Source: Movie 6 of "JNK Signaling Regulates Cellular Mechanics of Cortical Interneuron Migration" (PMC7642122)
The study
The authors culture explants of mouse embryonic day 14.5 medial ganglionic eminence (MGE), a source of cortical interneurons, on a layer of dissociated cortical cells. They film interneurons migrating out, and test the role of JNK signaling with an inhibitor or by deleting the Jnk genes.

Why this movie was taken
It is the wild-type (WT) reference for the genetic experiment; no drug is used. Interneurons carry Dlx5/6-Cre-IRES-EGFP and appear green; the WT cortical cells beneath them lack this transgene and are unlabelled. Confocal z-series, 40x objective, 2 to 2.5 min between time points. Two clips play one after the other, each about 1 h; the first opens with the title card "WT - Growth Cone Split", and the second concerns the sides of the leading process, the long extension at the front of the cell. Open arrowheads are the authors' marks. Clock in h:min:s; scale bar 15 µm.

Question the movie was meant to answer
How does the shape of the leading process, at its tip and along its length, change over about an hour in a WT interneuron?

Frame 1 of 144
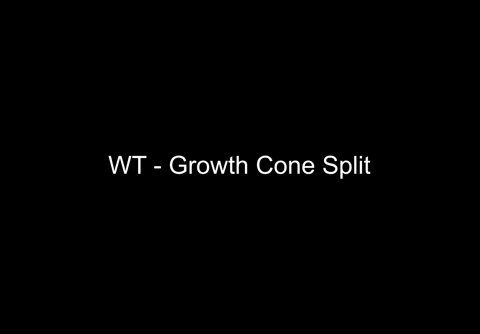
The system is a young cortical interneuron that has left its birthplace, the MGE, and is crawling over a layer of cortical cells. In the embryo these cells travel tangentially into the cortex, steering with a leading process that extends ahead of the cell body and ends in a growth cone. From other work, actin assembly pushes out the growth cone's edge, microtubules fill and stabilise the process behind it, and the nucleus follows in jumps, drawn forward by microtubule motors and pushed by actomyosin contraction at the rear. The cell typically changes course by branching: the growth cone splits, or a side branch sprouts from the shaft, and one branch is kept while others retract. JNK, a kinase that phosphorylates microtubule regulators such as doublecortin and MAPs, could influence this cycle.

This wild-type cell has its Jnk genes intact, so it sets the normal pace of branching against which the mutants are judged. Dlx5/6-driven EGFP fills the interneuron but not the cortical cells beneath, so its outline can be followed while its substrate stays unseen.

No cell is visible yet: the title card only announces a growth cone split, so the interneuron's starting state remains to be seen.

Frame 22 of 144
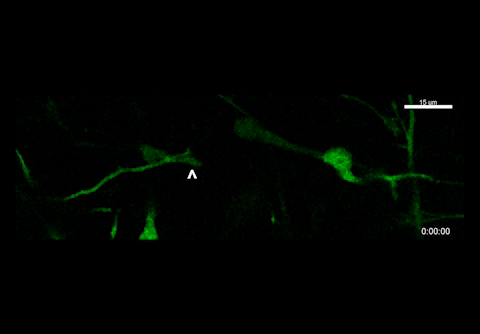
The filmed interneuron starts the hour with its growth cone already spread and forked. Its thin leading process, about 45 µm of which is clearly visible, widens at the marked tip into two short prongs, one continuing roughly forward and the other angled to the side. Probably actin is pushing out two parts of the growth cone edge while the region between them lags. Whether microtubules have entered either prong cannot be seen with a cytoplasmic GFP fill, so this may be an early split or just a ragged, exploring edge; persistence and lengthening will decide. The cell body behind this process cannot be identified with confidence, and the dim, wide profile beside the tip may belong to a neighbour at another depth.

Another interneuron has a rounded, bright cell body and a process with what looks like a short side branch, although other processes cross it there. This is the first time point, so no movement can be judged yet.

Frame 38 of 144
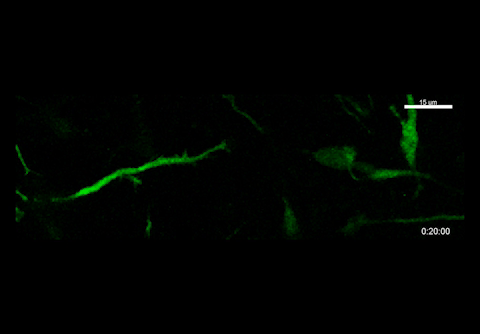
The interneuron's growth cone goes through a cycle of spreading, splitting and resolving. The opening fork drew together by 2.5 min and the tip re-spread; by 7.5 min it had split cleanly into two arms, about 10 and 6 µm long, each ending in a small growth cone. The split was brief: by 10 min the arms were part of one many-lobed fan, and by 15 min a single rounded growth cone led on the longer arm's side while the shorter arm thinned to a strand. By 20 min the tip was slender with tiny prongs, about 10 µm beyond the start but several µm behind its farthest reach. Probably the longer arm won adhesion and microtubule support while actin in the other collapsed.

As the tip narrows, the shaft thickens and sprouts fine protrusions and, from 15–17.5 min, a side branch about 6 µm long by 20 min, so exploration has spread along its sides. The brighter rear shaft could be cytoplasm moving forward, or more of the process entering focus.

The neighbour's side branch is gone within about 5 min. Its rounded body narrows to a bright strip as a dim, fast-moving cell slides over it, while a bright swelling appears farther along the process. Overlap prevents saying whether that swelling belongs to the same cell, so this cannot be read as nuclear translocation.

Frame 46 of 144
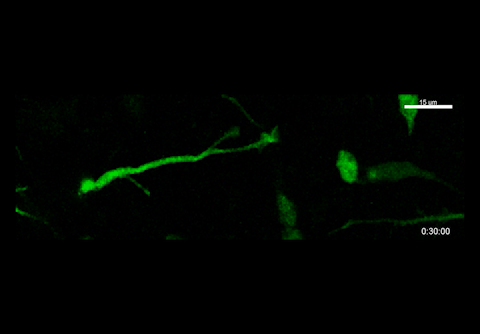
The interneuron now commits to a real growth cone split. By 22.5 min the narrowed tip has re-spread into thin lobes, and by 25 min two frilly lobes sit one behind the other. The front lobe drives ahead while the rear one fans off the shaft, becoming by 30 min a branch about 13 µm long with its own small growth cone. The leading tip gains roughly 16 µm in 10 min. This fork persists and lengthens, unlike the first, so microtubules have probably entered both arms.

The shaft's fine protrusions are lost, but its side branch first forks at its tip at 22.5 min, then straightens and reaches about 14 µm at 27.5 min before drawing back to about 10 µm by 30 min, giving the cell three competing tips. A bright swelling rounds up at the rear, perhaps the cell body or the dilation ahead of it.

Among the neighbours, the dim body moves about 13 µm between 25 and 27.5 min into the swelling ahead, suggesting nuclear translocation. The bright rounded body it had been overlapping is left behind, so it is probably a separate cell.

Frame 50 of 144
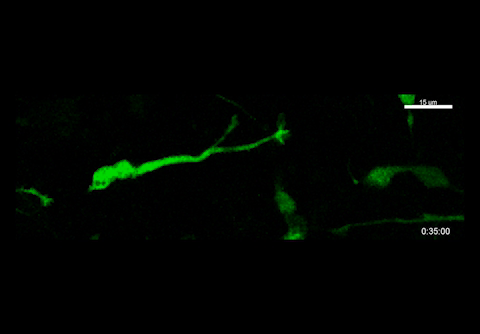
The interneuron now moves its rear while keeping the forked front. Between 32.5 and 35 min the small bulb at the back becomes a two-lobed swelling about 14 µm long, and its rear edge advances only about 4 µm. No body was visible trailing behind, so the soma probably rose into the imaged depth as it moved up. The front lobe lies where the shaft already bulged at 32.5 min, so the rear lobe may hold the nucleus as it closes on a dilation ahead, though GFP fill cannot confirm this.

The shaft's side branch shortens to about 5 µm and fades at 32.5 min, and is gone by 35 min as the swelling reaches its base, so it was a transient probe. The fork persists: its rear branch swings outward without net growth, while the leading growth cone compacts, then re-spreads into prongs about 4 µm ahead. The front arm also thickens, suggesting it is favoured.

The neighbouring bright body squeezes forward about 10 µm, leaving a thin trailing remnant, as nuclear translocation would.

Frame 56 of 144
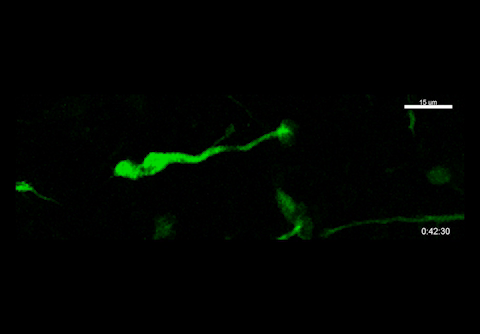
The interneuron goes through a load-and-jump cycle, moving its rear forward while keeping one leading tip and shortening the other. From 35 to 40 min the rear edge barely moves, but cytoplasm redistributes: the two-lobed swelling rounds into a smaller body joined by a thin neck to a thicker dilation in the shaft. By 42.5 min the rear has jumped about 6 µm, the neck is broad and the dilation is fuller. Probably the centrosome and Golgi enter the dilation first, then microtubule motors and rear actomyosin bring the nucleus up. The dilation now lies beyond the neck and ahead of the earlier front lobe, so either it has moved forward or a new one has formed.

The rear branch shortens from about 13 to 10 µm and dims, which fits retraction, although some may be leaving focus. The leading growth cone narrows to a club, then re-spreads with little net advance, so the soma is catching up.

A neighbour's growth cone extends almost to the cell's rear, then withdraws; contact is not clear.

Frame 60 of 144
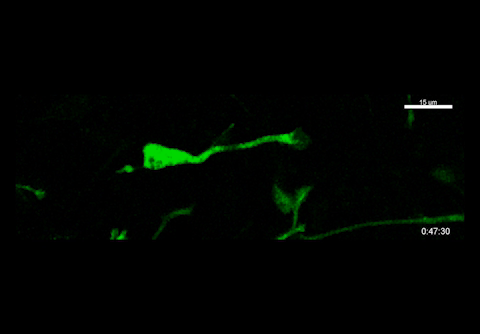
The interneuron completes its nuclear translocation, then advances its leading tip. Between 42.5 and 45 min its rear edge jumps about 9 µm and the soma merges with the dilation into a single wedge; over the next 2.5 min the soma almost stops. This fast-then-still timing fits actomyosin squeezing the rear while microtubule motors pull the nucleus, though the nucleus itself is unlabelled. A beaded thread left behind thins as its bead moves about 4 µm forward, probably rear membrane and cytoplasm being reeled in after release.

The leading growth cone gains roughly 5 µm, mostly after the soma stops. The rear branch reaches out to about 14 µm as a thin thread while the soma jumps, then returns to about 10 µm without its growth cone, with only a faint veil along its base. It is therefore losing, but by probing and falling back rather than by steady retraction.

Neighbours remodel too: one broad, blade-like process tip opens into two arms, while another's forked tip resolves to one prong.

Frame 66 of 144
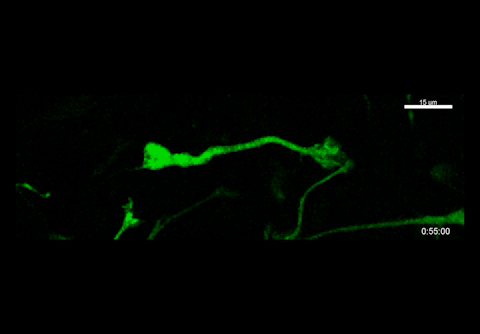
The interneuron has resolved its fork to one leading tip and now reaches forward while its soma stays put. The losing rear branch is absent by 50 min and remains so when the shaft is fully visible again, so it has probably retracted. The winning growth cone first pulls in its thin veil, then fans out by 52.5 min and surges about 10 µm by 55 min. It ends broad, ruffled and lobed, probably with fresh actin protrusion at its edge, and has bent toward a neighbour's process.

The soma's rear edge does not move, but its wedge becomes a rounded body with a swelling in the shaft ahead, perhaps loading for another translocation. The trailing bead joins the soma, supporting the reeling-in idea.

The neighbour's slender arm extends about 15 µm in 5 min, then stalls where the two tips meet or overlap; contact is unproven. Its blade-shaped partner stays behind as a dim, detached patch, so it may have been another cell's process rather than a true arm.

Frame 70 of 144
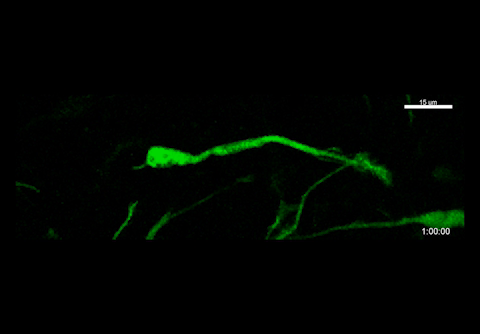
The interneuron streamlines its growth cone and drives its leading process forward while its soma holds still. The broad, lobed growth cone compacts by 57.5 min, then lengthens into a narrower club by 60 min. Its front advances about 13 µm at a fairly even pace, beyond where the neighbour's tip was last seen. Whether that neighbour has stopped or is crossing cannot be told, because both cells carry the same GFP and their tips overlap; some of the far signal could be the neighbour's. Fine strands and a small loop stay beside the new shaft, probably remnants of the fan's edges as its membrane and actin gather into one axis.

The soma's rear edge moves only about 1 µm, yet the swelling just ahead merges with it into a teardrop, and a fresh dilation forms farther along the shaft. This fits loading for another nuclear jump, though no jump is seen.

A neighbour's forked tip again resolves to one prong. Over the hour, this WT cell has split, chosen an arm, advanced its soma and extended again.

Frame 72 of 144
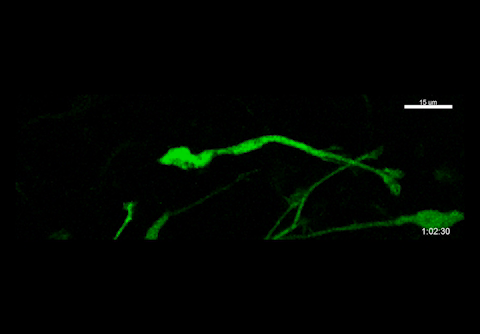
The interneuron makes the nuclear jump it had been loading for, and its growth cone splits again. In 2.5 min the bulk of the soma shifts forward about 5–6 µm, while the rear narrows to a point and the trailing thread disappears, probably absorbed. The soma becomes bent and pinched into two lobes, and the stretch behind the shaft dilation thins. This fits rear actomyosin squeezing while microtubule motors pull a deforming nucleus toward the dilation, though the nucleus is unlabelled.

Unlike the earlier jump, the front does not wait: the tip gains about 4 µm as the club opens into two short lobes. This could be a new fork or only brief actin exploration.

The neighbour's process now crosses the interneuron's shaft and ends in a small growth cone about 11 µm beyond, so meeting this cell, touching or not, did not stop it. Part of the ruffled patch at the crossing was probably this neighbour's growth cone.

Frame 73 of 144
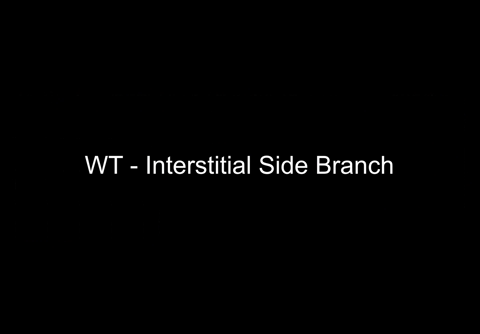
The movie now turns to the leading process's other way of branching: a side branch that sprouts from the shaft, behind the growth cone. No cell is visible behind the title card, so the first interneuron's last tip fork stays unresolved, and the next clip should be read as a separate recording.

The two routes pose different problems for the cell. A splitting growth cone divides an edge where actin is already assembling, whereas a shaft branch must start actin protrusion on a quiet stretch packed with bundled microtubules. That may be why growth cones rarely form anew along the leading process in other MGE cultures (PMC11412908). From work in other neurons, an actin patch first raises a filopodium, which lasts if microtubules loosen or are severed locally and enter it. JNK could act at that step through its microtubule-regulating targets, though a WT clip cannot test this.

The first cell's side branch reached about 14 µm and lasted more than 15 min before vanishing, so neither emergence nor length alone means commitment; persistence will be the useful measure here.

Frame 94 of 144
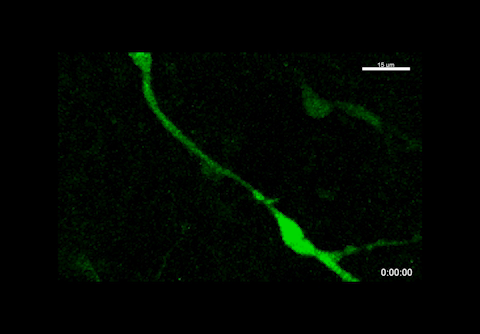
A second interneuron begins its recording with protrusions already along its processes, though it is not yet clear which are its own branches. Its spindle-shaped soma, about 17 µm long, has processes at both ends. One is a thick trunk that appears to give off a thin branch close to the soma, at least 25 µm long with a small swelling near its base. That length suggests microtubules support it, though GFP fill cannot show them, and a neighbour's process crossing here would look similar.

The other process is slender and runs about 65 µm to a widening at the field's edge, which could be a growth cone or another cell's body. Near the soma it carries a small swelling and a spur about 4 µm long, probably an actin-based protrusion at an early stage. The dim bulge farther along may be a cell at another depth.

Which end leads is undecided: soma movement will settle it, and persistence will show whether the spur becomes a branch.

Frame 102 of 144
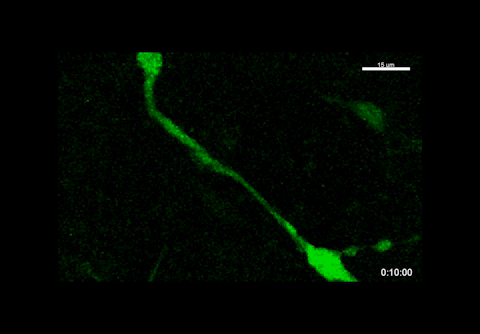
The interneuron settles its direction: its soma travels toward the thick trunk, so that is the leading end. The rear edge advances about 5 µm in each of the first two intervals. In the third it barely moves, while the widest part of the soma still slides at least 4 µm into the trunk; then the bulk slows and the rear gains another 2–4 µm. Rear and bulk taking turns would fit rear actomyosin and nucleus-pulling microtubule motors acting partly in alternation. As the soma enters the trunk, it swallows the stretch up to the side branch, which now leaves the soma's shoulder. That branch keeps its place but becomes beaded, with thinning links, probably losing support; a crossing neighbour's process remains possible.

The spur becomes a faint loop, then vanishes, while faint veils appear closer behind the advancing soma. The slender process may therefore be a trailing process, or the leading process of a follower whose body is the rounded profile entering at its far end. The cells' boundary is not resolved.

A dim neighbour's rear swelling merges into the one ahead between 2.5 and 5 min, consistent with nuclear translocation.

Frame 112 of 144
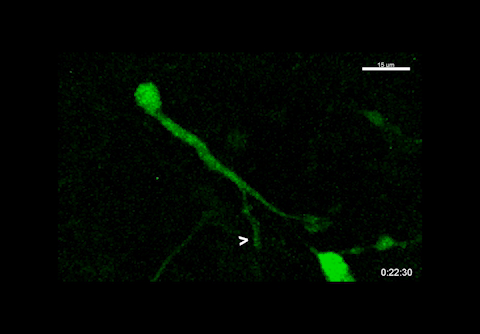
The follower interneuron now starts a true side branch and extends it quickly. A veil on the mid-shaft at 12.5 min collapses without branching. By 15 min a spur about 4 µm long stands some 13–15 µm farther forward; by 17.5 min it is about 9 µm long and already fans into a small growth cone, which spreads wider and sends out a fine filament at 20 min, then slims into a branch about 18 µm long by 22.5 min. Probably actin opened the site and microtubules then entered, since the branch elongates as its fan slims, though GFP cannot show them.

The primary tip also survives: a small growth cone emerges ahead of the branch as a gap opens behind the front cell. This corrects my reading: most of the slender process is the follower's leading process, overlapping the front cell's short trailing remnant.

The follower's soma pushes forward until 12.5 min, slows at the shaft's bend, then draws in its rear about 8 µm and rounds up while its front creeps only a few µm, suggesting rear contraction. A neighbour's thin process meanwhile grows toward the new branch.

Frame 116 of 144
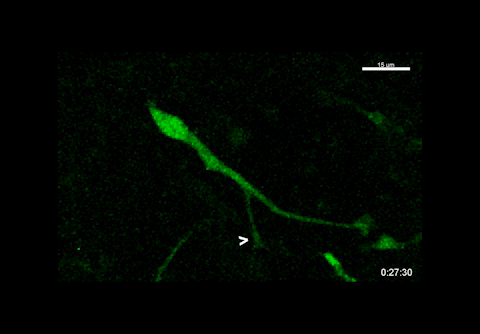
The follower interneuron makes a nuclear jump while keeping both its branch and its primary growth cone. Up to 25 min its soma only elongates and broadens into the shaft; in the next 2.5 min it jumps about 9 µm and becomes a spindle with a pointed, drawn-out rear. That fits the rear contraction suggested earlier, with microtubule motors probably pulling the unlabelled nucleus. The swelling ahead barely moves, so the soma closes on it.

The primary tip gains about 9 µm as its growth cone slims, then about 4 µm as it fans out again, and the shaft behind it thickens. The side branch holds at roughly 16 µm but thins, so the primary arm seems favoured, though nothing is resolved.

The neighbour's thin process reaches within about 6 µm of the branch, then withdraws or fades. The front cell moves almost out of view, but its beaded "branch" stays behind without a visible link, making a neighbour's process the likelier reading.

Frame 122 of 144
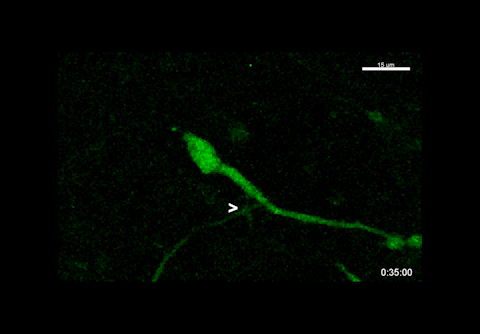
The follower interneuron loads and then fires another nuclear jump, while its side branch gives way. Until 32.5 min its soma rounds up, drawing in its pointed rear but barely advancing, as the swelling ahead stays put and the shaft beyond it thickens. In the next 2.5 min the soma's bulk shifts about 12 µm and merges with that swelling, leaving a small bead behind. This supports the swelling being the forward docking site, probably holding centrosome and Golgi, for a nucleus pulled by microtubules and pushed by rear actomyosin.

The side branch holds at about 18 µm until 30 min, thins and kinks by 32.5 min, then shortens to about 9 µm by 35 min, when its link to the shaft is very faint. The neighbour's thin process regrows over the same minutes: its growth cone nears the branch at 30 min, reaches the kink by 32.5 min, and by 35 min its process runs straight past the branch to the shaft. The kink therefore precedes the soma's jump and coincides with the neighbour's arrival, but contact is unproven.

The primary arm thickens and reaches swellings at the field's edge, where its own tip cannot be separated. It increasingly looks favoured.

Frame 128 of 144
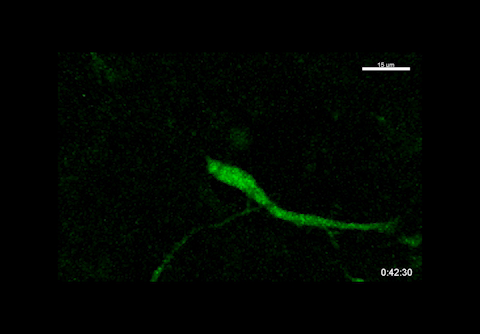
The follower interneuron replaces a failing side branch with a new probe nearer its tip as its soma squeezes into the shaft in steps. The rear edge draws in about 6 µm by 37.5 min, then 2–3 µm per interval. The soma's widest part moves about 5 µm by 37.5 min, almost rests until 40 min, then slides about 7 µm forward as the body narrows. Probably the nucleus moves then, pulled by microtubule motors and pushed by rear actomyosin. The trailing bead separates and disappears, so it may have been shed.

At 37.5 min the old side branch, still about 11 µm long, stands across the neighbour's process; its outer arm fades, leaving only a short link by 42.5 min. The neighbour's process still reaches the shaft, though touch and overlap look alike.

Farther forward, a spur seen at 37.5 min becomes a small ruffle, then a thin filament about 7 µm long, probably fresh actin protrusion.

The primary tip, separable again from 40 min, advances about 3 µm and flares into a growth cone. The swelling it met was probably another cell's, though slight retraction is possible. The shaft thickens, supporting this arm as favoured.

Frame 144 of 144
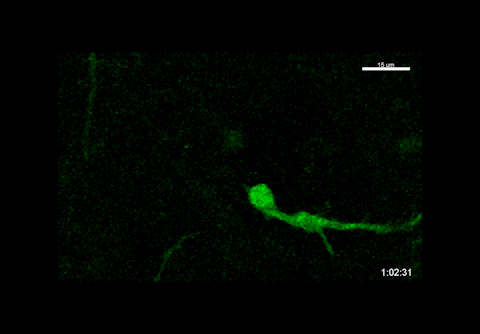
The follower interneuron keeps its new side branch while its soma compacts against a narrow neck at the shaft's bend. The soma's bulk slides about 6 µm up to the neck by 47.5 min, then almost stops there until 57.5 min while the rear keeps drawing in. A spindle about 19 µm long at 45 min becomes an oval of about 13 µm and then a near sphere, which shifts forward only about 3 µm in the last 5 min. Rear actomyosin is probably contracting while the nucleus waits. A swelling gathers at the side branch's base from 55 min, about 16 µm ahead of the soma, probably loading for another jump, which is not seen.

The side branch reaches 8–11 µm and carries a small growth cone at 47.5–52.5 min, then becomes a plain, slightly thicker rod; it has outlasted its filament stage by 20 min, so microtubules may have entered. The old branch's link is gone, and the neighbour's process withdraws or fades back about 18 µm. The primary tip surges roughly 6 µm by 47.5 min, then reaches the field's edge, where it may overlap another process.

Over this hour, the cell tests and discards side branches while its main axis persists; the last branch's fate remains open.

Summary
A migrating interneuron explores with its leading process and moves its nucleus forward in steps. From other work, actin pushes out growth cones, microtubules stabilise branches, and motors and rear actomyosin move the nucleus; GFP shows only the resulting shapes.

In the first clip, an early split, clearest at 7.5 min, resolved by 15 min. A shaft branch then grew to about 14 µm at 27.5 min and was gone by 35 min. A lasting tip split began at 22.5–25 min; its rear arm reached about 13 µm, shortened, re-extended to about 14 µm at 45 min and was lost by 50–52.5 min. Meanwhile the soma jumped about 9 µm at 42.5–45 min. The surviving tip then fanned, advanced, and opened into two lobes at 62.5 min as the soma jumped again.

In the second clip, the follower cell sprouted a shaft branch at 15 min that reached about 18 µm by 22.5 min. Its soma jumped at 25–27.5 and 32.5–35 min. The branch failed from 32.5 min, while a spur nearer the tip, first seen at 37.5 min, became a branch that survived to the end.

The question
The leading process is remodelled continually while its main axis persists. Its tip alternates between slender, club-like, fanned and forked forms over minutes; one fork lasted roughly 25 min before one arm won (frames 40–64, clearest at 46–50), and another began at frame 72. Split-then-eliminate is also usual for control MGE cells elsewhere (PMC11412908). Along the shaft, protrusions ranged from spurs lost within minutes to branches lasting about 15–20 min (first cell, frames 34–48), about 25 min (frames 106–127) and at least 20 min (frames 128–144). All three exceed the 10 min persistence the authors require to measure a side branch (their Movie 3 legend).

The movie answers this clearly for shape in these cells, but only partly for WT behaviour generally: few cells are shown, neighbours overlap, and the final fork and last branch remain unresolved. It cannot show what JNK does.

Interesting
1. Some branch losses fall near nuclear jumps, but the link is loose. The follower's side branch halved during the 32.5–35 min jump and the first cell's rear arm vanished within about 5–7 min of its jump. Against this, the follower's branch survived its first jump intact, had already kinked before the second, and the first cell's rear arm lengthened during its jump. Translocation might withdraw support from branches that are already weak, or the timing may be chance. Low confidence; test by timing many cells, then blocking myosin II acutely.

2. A swelling gathered at the new side branch's base from 55 min. In the study's control cells the centrosome moves into such a swelling (Movie 9), so the organelles may pause at a branch point while a direction is chosen. The swelling is clear, its contents here a guess; image centrosome, Golgi and nuclear markers together.

3. The first cell's process and a neighbour's crossed without evident arrest or collapse (frame 72), whereas the follower's branch kinked as a neighbour's process reached it (frame 120) and shortened as that process ran on to the shaft (frame 122). Contact might matter differently for tips and side branches, but touch is unproven. Low confidence; use two-colour membrane labels with finer z-sampling.

